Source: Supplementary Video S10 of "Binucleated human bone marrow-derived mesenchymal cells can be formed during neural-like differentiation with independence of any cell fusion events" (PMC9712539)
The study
The authors culture mesenchymal stromal cells from the bone marrow of healthy human donors (passages 3-4), put them in a neural induction medium (retinoic acid, dibutyryl cAMP, BDNF, GDNF and IGF-1, after 2 days in serum-free basal medium), and follow living cells and their nuclei by time-lapse microscopy.

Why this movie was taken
It is one of several that follow the nucleus within single cells in this medium. Cells were transfected with histone H2B-GFP, which labels chromatin, so nuclei of expressing cells are green; not every cell expresses it. Grey is the transmitted-light (phase-contrast) image, overlaid with green in a single panel. A white arrow in the first frame points to a green nucleus. Widefield microscope, gridded culture dish coated with collagen IV. Images were taken every 30 min within the first 71 h after induction medium was added; the file has about 120 distinct frames. No clock or scale bar is visible in the frames checked, so exact start and end times are unsure.

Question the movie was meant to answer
How do the shape and position of the nucleus relate to the shape and movement of the cell over time?

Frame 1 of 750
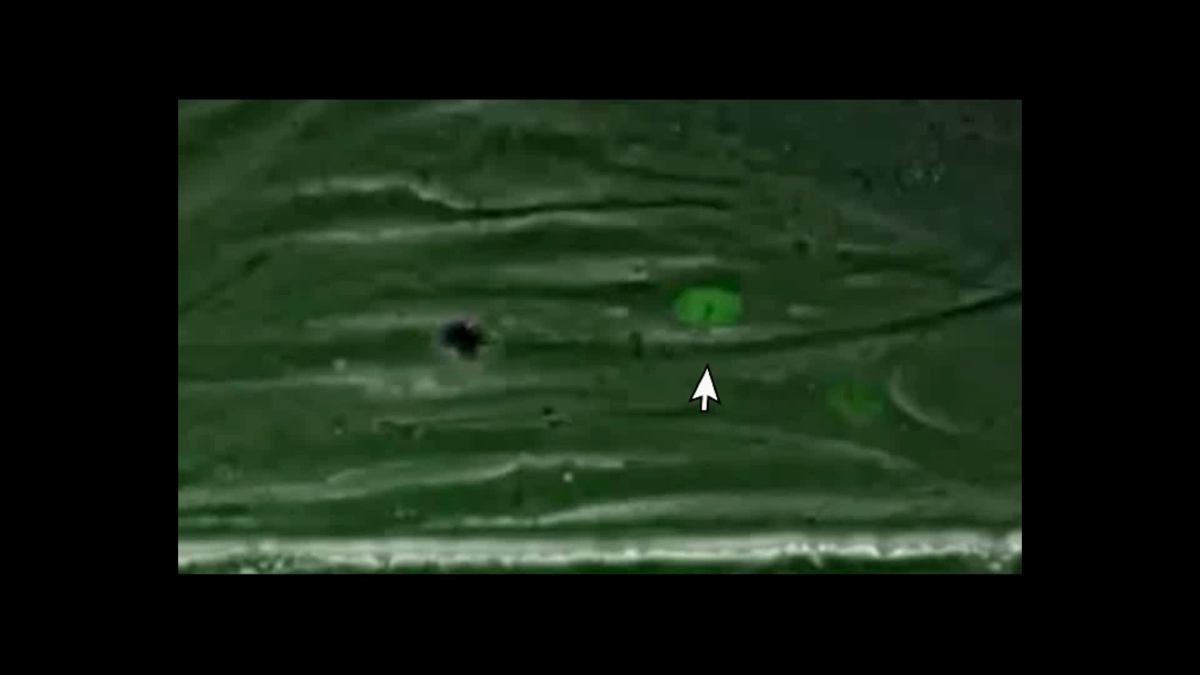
These human bone-marrow stromal cells are still in their flat, fibroblast-like state, spread on collagen IV and packed side by side as long parallel bodies; their low-contrast edges, without bright halos, indicate thin, well-attached cytoplasm. In spread fibroblasts generally, integrin adhesions anchor contractile actin bundles, and bundles passing over the nucleus flatten it, while the LINC complex couples the nuclear envelope to actin and microtubules. Lamins and chromatin resist this load, so nuclear shape reflects the balance of forces in the cell.

H2B-GFP is built into nucleosomes and so reports chromatin. The arrowed nucleus is a smooth oval with its long axis along the cells, as expected if the elongated cytoskeleton sets its shape. Its signal is fairly even, without condensed chromosomes, so the cell is in interphase; a small dark gap is probably a nucleolus, which holds little chromatin. A second nucleus nearby is fainter, probably because it expresses less reporter, and unlabelled neighbours may simply not express it.

The induction medium supplies retinoic acid, a cAMP analogue that can relax actomyosin contractility, and growth factors. The experiment asks whether the nucleus changes shape or position as the cell retracts, extends or moves. A single frame cannot yet show any response.

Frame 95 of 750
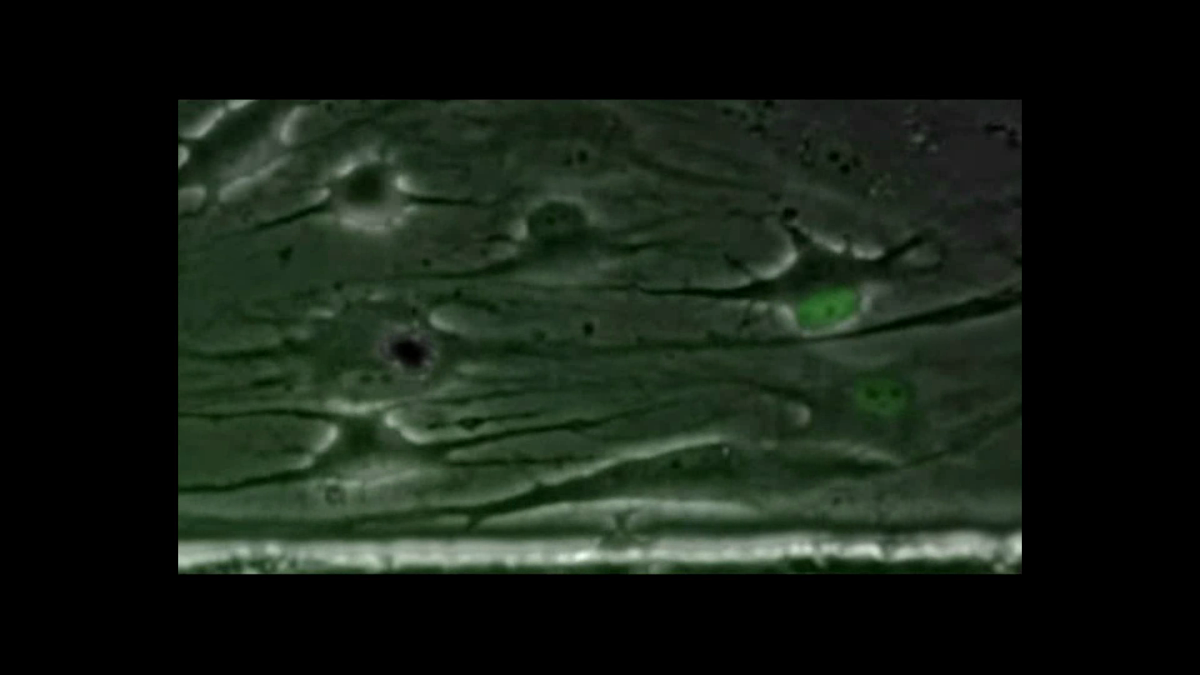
The stromal cells are giving up their flat, spread state: they draw cytoplasm in around the nucleus and leave thin arms that look like remnants of the former cell rather than new outgrowth. Rounder bodies with bright phase halos, meaning thicker cells, appear mostly late in the interval, in the arrowed cell and several neighbours. Such a shared response suggests a common cue, probably the medium: cAMP signalling can inhibit RhoA and dismantle stress fibres and adhesions, so lamellae collapse. Cell stress could look similar.

The arrowed nucleus travels steadily, well over one nuclear length along the cell axis, beginning before its cell visibly contracts. Retraction therefore cannot simply have started the movement; cell migration or cytoskeletal pulling may contribute. It ends eccentric, at the edge of the shrunken body, and tilted, yet remains a smooth oval with intact interphase chromatin. Clear dark holes, probably nucleoli, are now visible in both labelled nuclei.

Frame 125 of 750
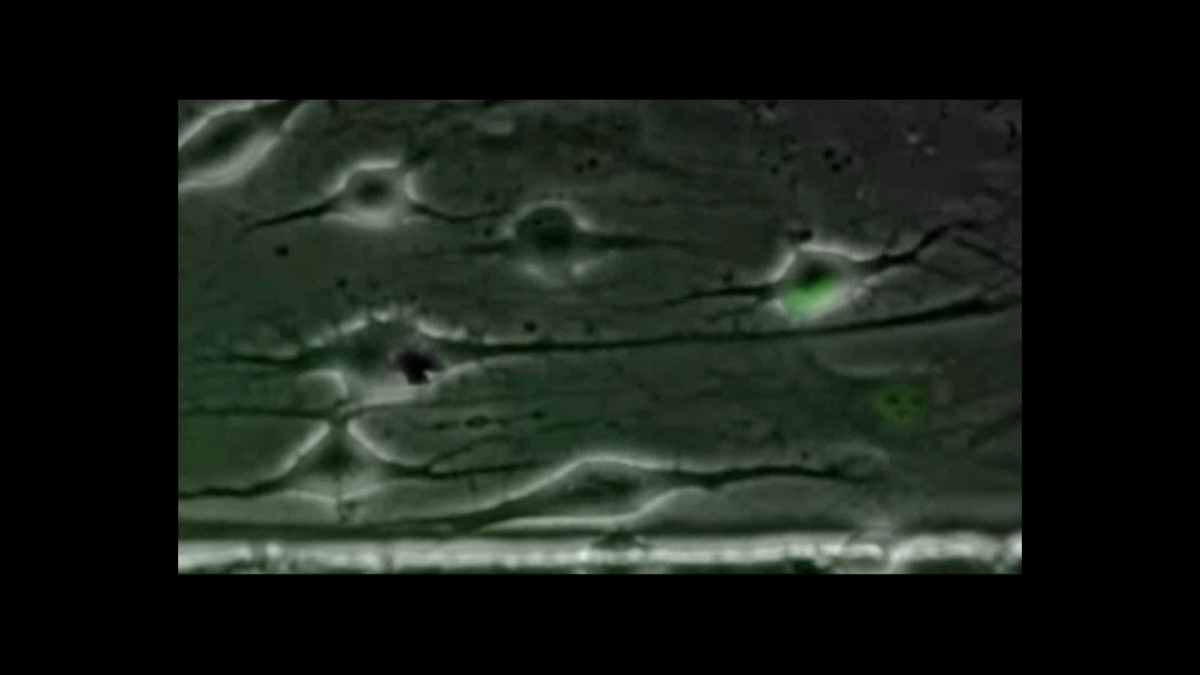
The stromal cells keep rounding up around their nuclei, and the arrowed nucleus now deforms along with its cell. As that body becomes compact and ringed by a phase halo, the H2B-GFP outline changes progressively from a smooth oval to a narrower, oblique bean shape, with its flattened face toward the dark, thick cytoplasm. Its nucleoli can no longer be made out. Cytoplasm and organelles crowding into a shrinking body probably press the nucleus against the cortex, though tilting or leaving the focal plane would also narrow its outline. The fainter nucleus, in a cell that still looks flat, stays broad with clear nucleoli, which supports a link between nuclear shape and cell retraction.

Neighbours draw in concave or scalloped margins between points that still hold, leaving tapered arms. Such arcs usually mean tension between remaining adhesions, so contractility is probably not lost altogether, which qualifies the earlier idea of simple RhoA inhibition.

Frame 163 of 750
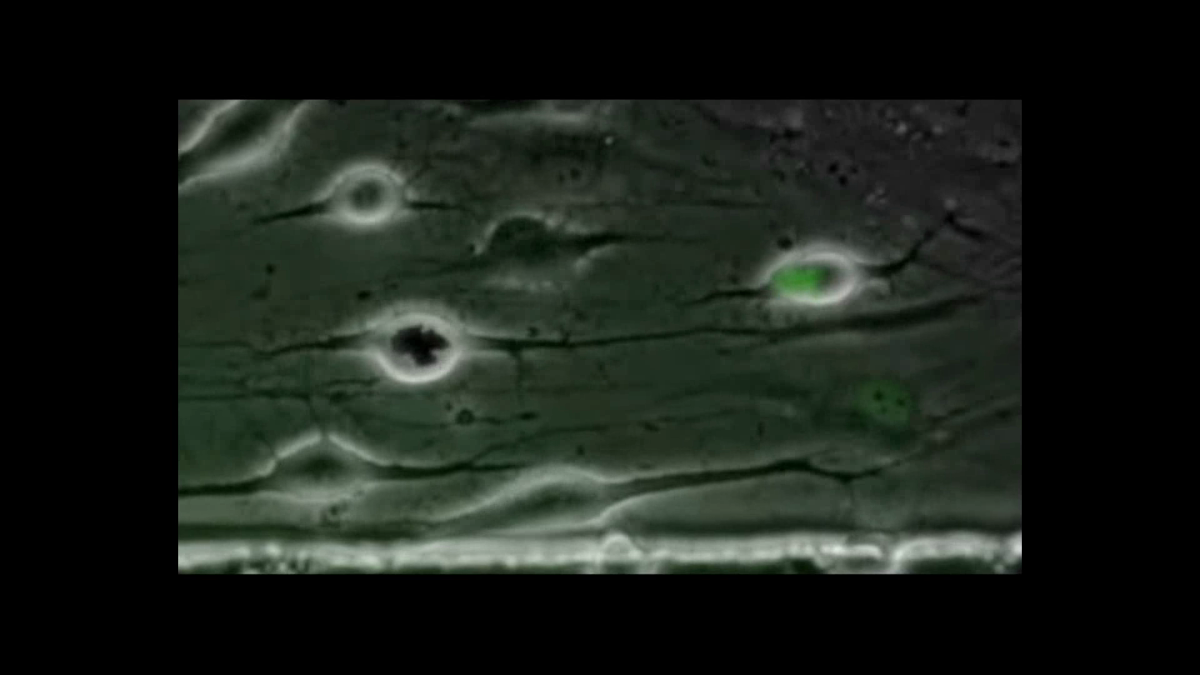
The arrowed cell's nucleus is mobile inside the rounded body. It first lies as a crescent along one flank, then moves round the cortex to the pole where the shorter arm begins, while the body lengthens into an oval along its arms. There it is blunter, so its narrowing was not fixed. Microtubule motors or actomyosin flow could shift it, but a loosely attached body could also roll, carrying the nucleus with it. Chromatin stays undivided and uncondensed, so this rounding is not mitotic. The faint nucleus stays broad with clear nucleoli in its flat cell.

The neighbour with the dark inclusion loses its scalloped margin, then quickly balls up between persisting arms, as expected when the last lateral adhesions release and cortical tension takes over. Below it, a tent-shaped cell loses its peaked tether and sinks back to a lower profile. Another cell's halo weakens as its edge becomes ragged, perhaps early respreading, so rounding may be reversible.

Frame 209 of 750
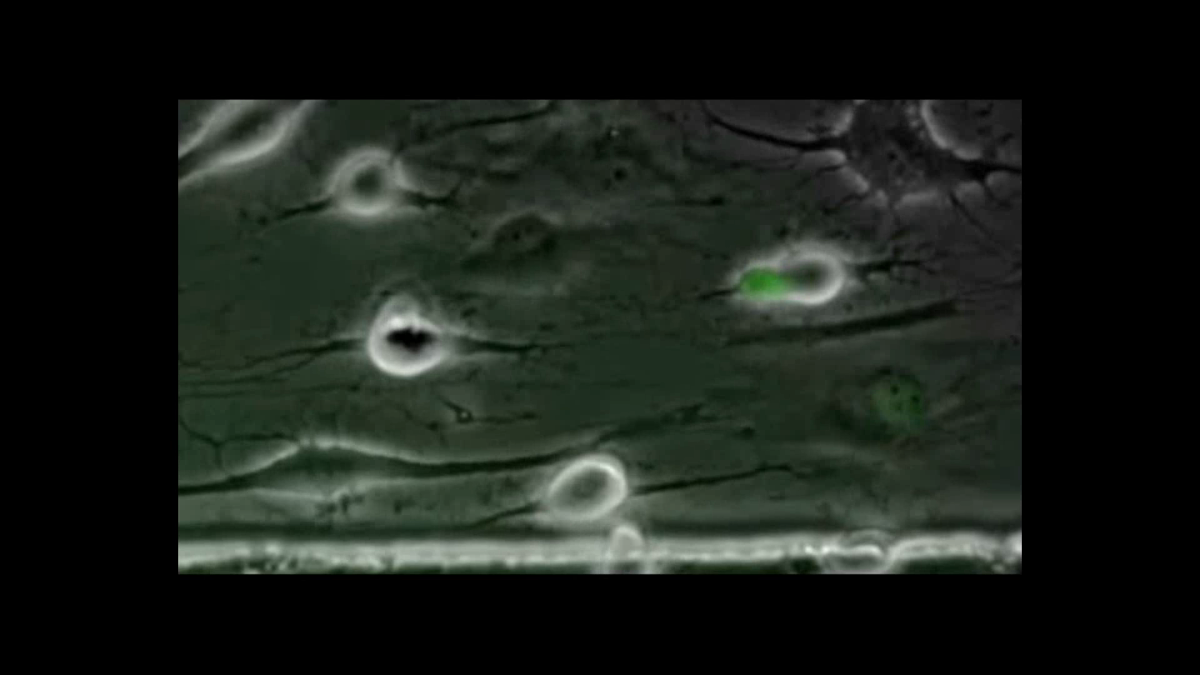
The arrowed cell pushes its nucleus out of the main body and into the base of the shorter arm. The nucleus first tilts and stretches toward that arm, then becomes a short oval filling its own lobe, with a waist separating it from the bright cytoplasmic lobe. It moves farther than the body does, so rolling alone is a weaker explanation. Cortical contraction behind the nucleus or microtubule motors pulling it could both do this. The H2B-GFP signal shows one intact nucleus, so the waist is not cytokinesis. The longer arm shortens meanwhile. The faint nucleus stays broad in its flat cell.

Retraction also spreads. A flat neighbour becomes stellate with scalloped margins, and the spindle cell beside the grid line narrows, then abruptly balls up, probably as its last lateral adhesions fail. The cell with the inclusion raises a pale, thin-rimmed bulge that lasts at least two successive images. Ordinary blebs retract within 1-2 min (PMC4632591), so this one is probably not a single bleb. Its unlabelled nucleus may be pushing the membrane out, as the arrowed nucleus does, or cortical pressure may sustain it. The ragged cell keeps flattening and losing its halo, strengthening the case that rounding is reversible.

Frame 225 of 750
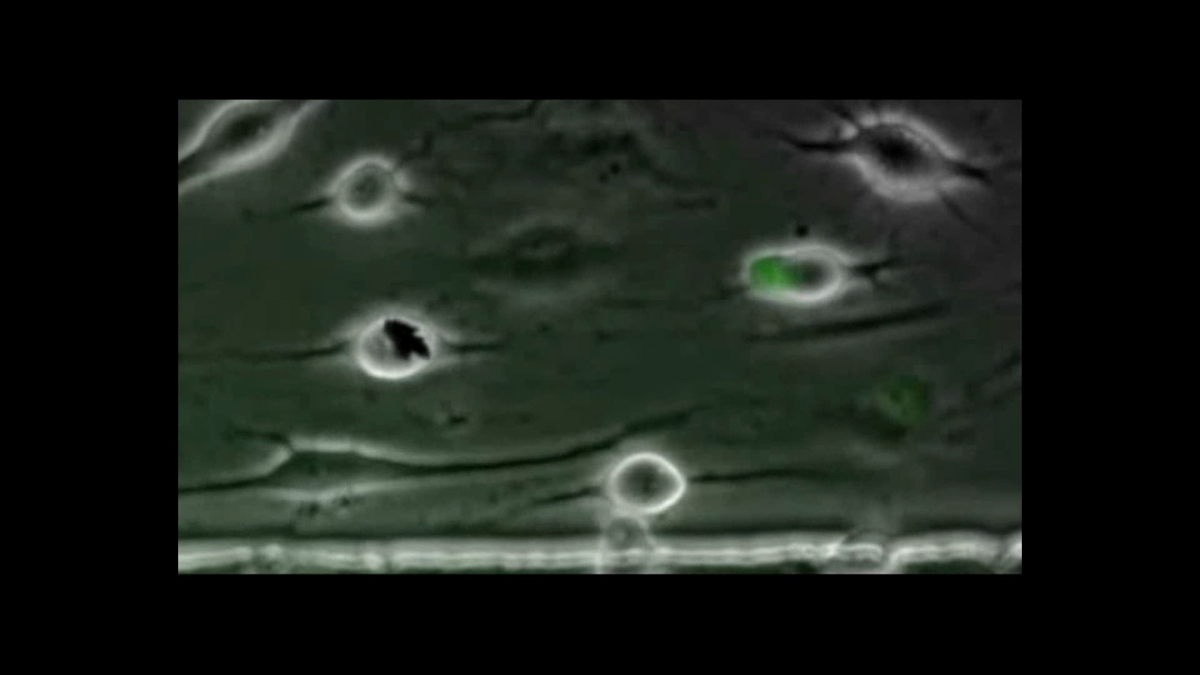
The arrowed cell partly reverses its nuclear excursion. The waist fades, and the stretched nucleus becomes blunter and taller, capping one end of a smooth oval body. The bulge was therefore transient, perhaps because cortical constriction relaxed or tension in the shorter arm, now hard to see, fell. The H2B-GFP signal still shows one intact interphase nucleus, so the nucleus keeps changing shape and position with its cell.

The stellate neighbour collapses quickly into a spindle: its scallops and most side tethers vanish while two opposite arms hold, as if its lateral adhesions failed first. The inclusion-bearing cell resorbs its bulge as its inclusion turns, consistent with a rearranged cell interior, perhaps a nucleus slipping back inside. The rounded cell beside the grid line moves most of a body length along its existing arm, slowly and then faster, so rounded cells remain motile; traction from the arm ahead or contraction behind could drive this.

The faint nucleus's nucleoli blur with fine detail elsewhere, probably because focus shifted.

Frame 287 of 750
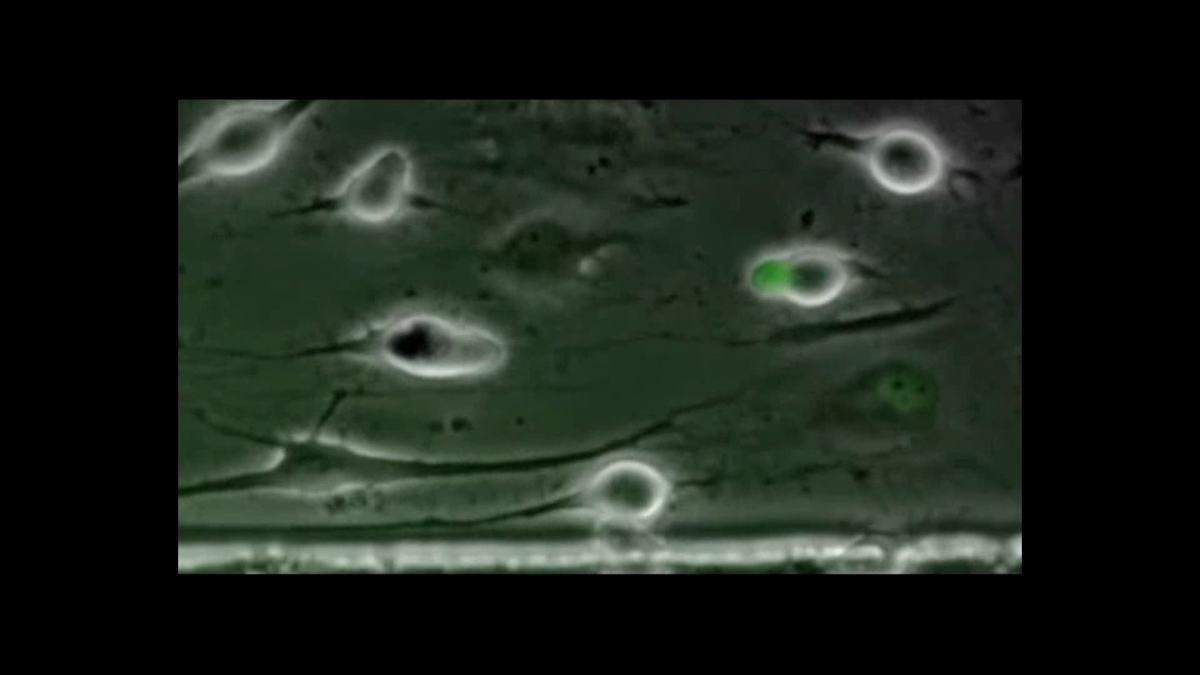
The arrowed cell pushes its nucleus back into a separate lobe. The nucleus tilts and stretches toward the shorter arm, then becomes rounder as the waist returns, while the cytoplasmic lobe hardly moves. The recurrence points to reversible internal forcing, probably cortical constriction or motor pulling. The H2B-GFP signal remains a single, uncondensed mass, so the cell is still in interphase.

The rounded cell beside the grid line first glides along one arm, lengthening into an oval, then reverses past its starting point and rounds up. Both arms persist, so the dominant pull or contraction probably switches sides. The inclusion-bearing cell extends a pale lobe away from its longer arm, which broadens into an elongated body and persists for hours, far longer than an ordinary bleb. It resembles the arrowed cell's nuclear lobe in contrast, and in other recordings of this study such finger-like lobes are filled by an H2B-GFP nucleus; this cell's nucleus, which lacks reporter, may likewise be inside.

The stellate-turned-spindle cell balls up between its arms. By contrast, the formerly tent-shaped cell, now a flat spindle, extends a thin side branch late on, plausibly true outgrowth. The faint nucleus's nucleoli reappear, supporting the focus explanation.

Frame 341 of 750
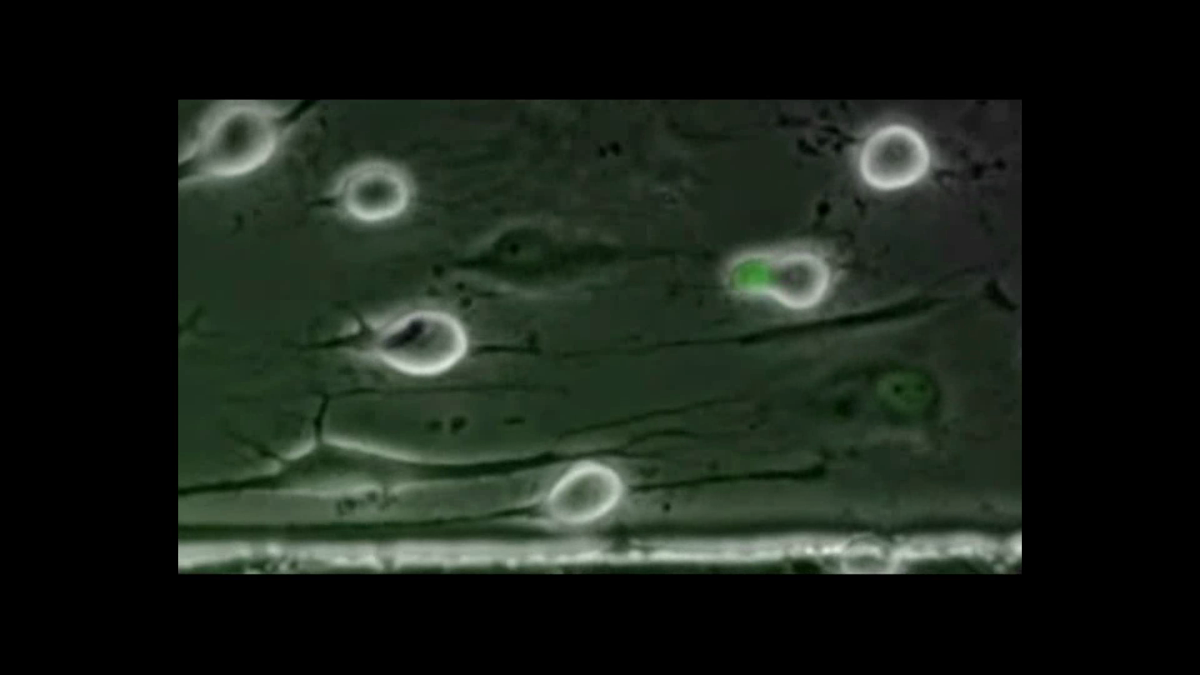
The arrowed cell now holds its nucleus in the separate lobe instead of letting it slip back. The waist deepens into a dumbbell shape, and the cytoplasmic lobe swings up and back around it before the whole cell shifts modestly toward the nuclear side. Sustained cortical constriction at the neck could keep the nucleus there. The H2B-GFP signal remains one rounded, uncondensed mass, so this is still not division.

The inclusion-bearing cell keeps its elongated lobe for most of the interval, then abruptly rounds up, leaving a thin, knob-tipped arm where the lobe was. That suggests an adhesion held while cortical tension drew the cytoplasm in. The cell beside the grid line shifts farther along its arm as an oval, trailing a long process behind it.

The flat spindle cell's far end splits into fine branches and its side branch lengthens, strengthening the case for outgrowth. A low-profile central cell becomes a clear tapered spindle with a visible nucleus, consistent with respreading, while two rounded cells lose visible arms. The faint nucleus stays broad.

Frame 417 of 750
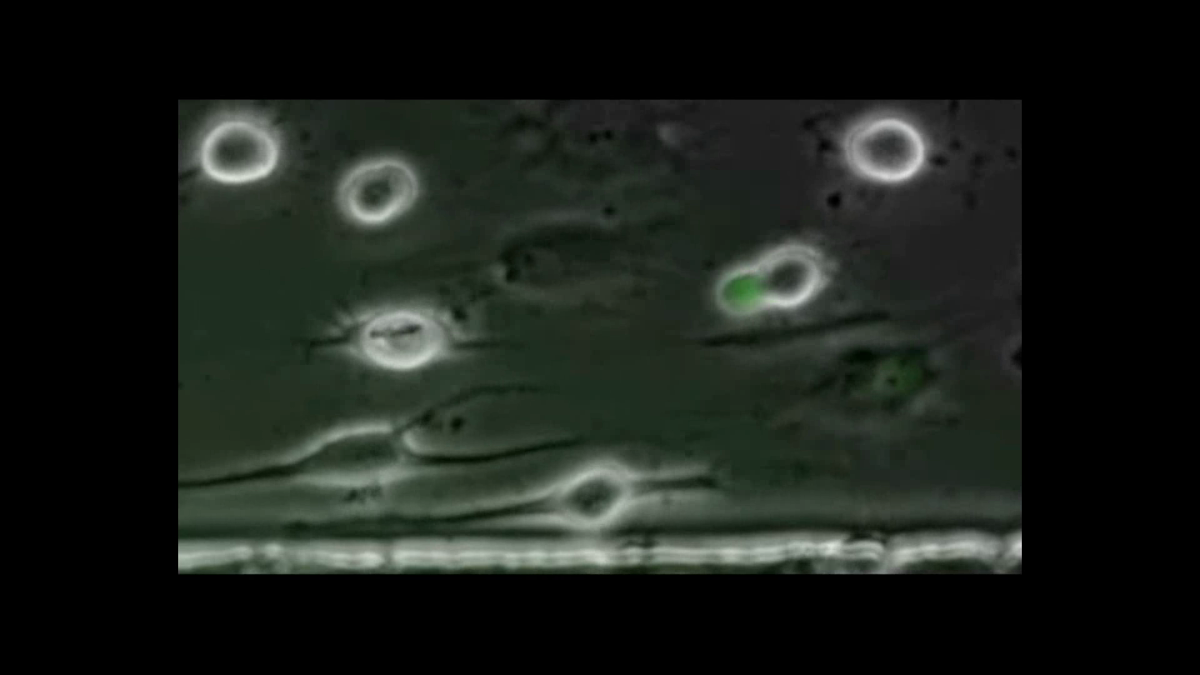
The arrowed cell keeps its nucleus outside the main cytoplasmic lobe while the whole dumbbell pivots obliquely. The nucleus stretches along the new axis, then becomes more compact as the neck sharpens again. Sustained cortical constriction still fits, and the pivot suggests weak attachment. H2B-GFP shows one uncondensed mass, so this is still interphase.

The second labelled cell begins to contract. Dark, thicker cytoplasm gathers against one flank of its faint nucleus and a pale rim appears around the body, while the nucleus keeps clear nucleoli.

The flat spindle cell remodels its outgrowth. Its fine far branches withdraw early, while the base of the side branch slides along the cell until it forms a fork ahead of a broader body.

Two rounded cells partly flatten, which could be early respreading. The cell beside the grid line shifts along its arm, then drifts back as a diamond with broad arm bases and a weaker halo. The inclusion-bearing cell becomes a lens fringed with fine processes. By contrast, the low central cell fades into flat cytoplasm, and another cell elongates before rounding up without visible arms. Retraction and spreading therefore coexist.

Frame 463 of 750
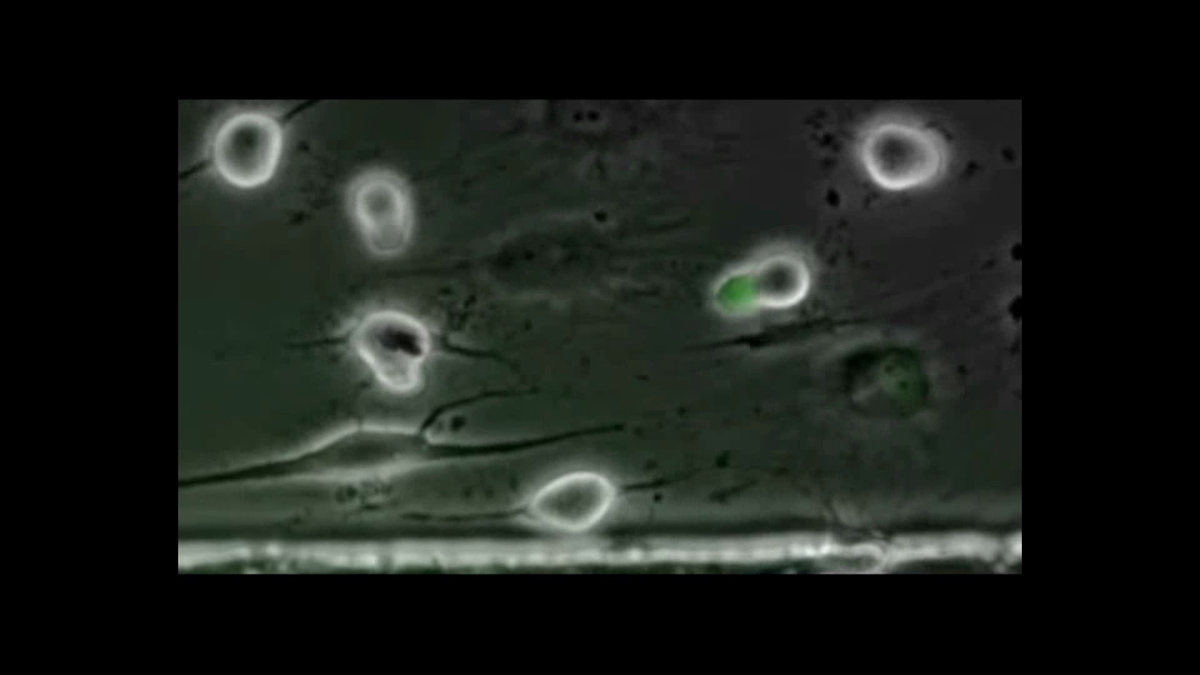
The second labelled cell contracts further. Its cytoplasm gathers into a dark, compact body, and its faint H2B-GFP nucleus becomes rounder and ends eccentric along one flank. Nucleoli remain visible, so this is interphase. It echoes the arrowed cell's earlier displacement, strengthening the link between cell retraction and nuclear position. The arrowed dumbbell only rocks about its neck.

The inclusion-bearing cell pushes out a pale lobe beside one arm, which then swings about a quarter-turn to the lower flank over roughly 1.5 h, becoming smaller and sharper. A circling bleb would be expected to move and renew within minutes. A nucleus held under the cortex is an alternative, since in other recordings of this study H2B-GFP-filled lobes swing around the cell in the same way; with no reporter here, the contents are unknown. A neighbouring rounded cell also protrudes on one side, then another.

Neither partial flattening lasts: the inclusion-bearing cell is rounded behind its lobe, and the cell beside the grid line loses its diamond shape and becomes a smooth oval with thin arms. The spindle cell's fork advances and its longer branch extends, so outgrowth continues.

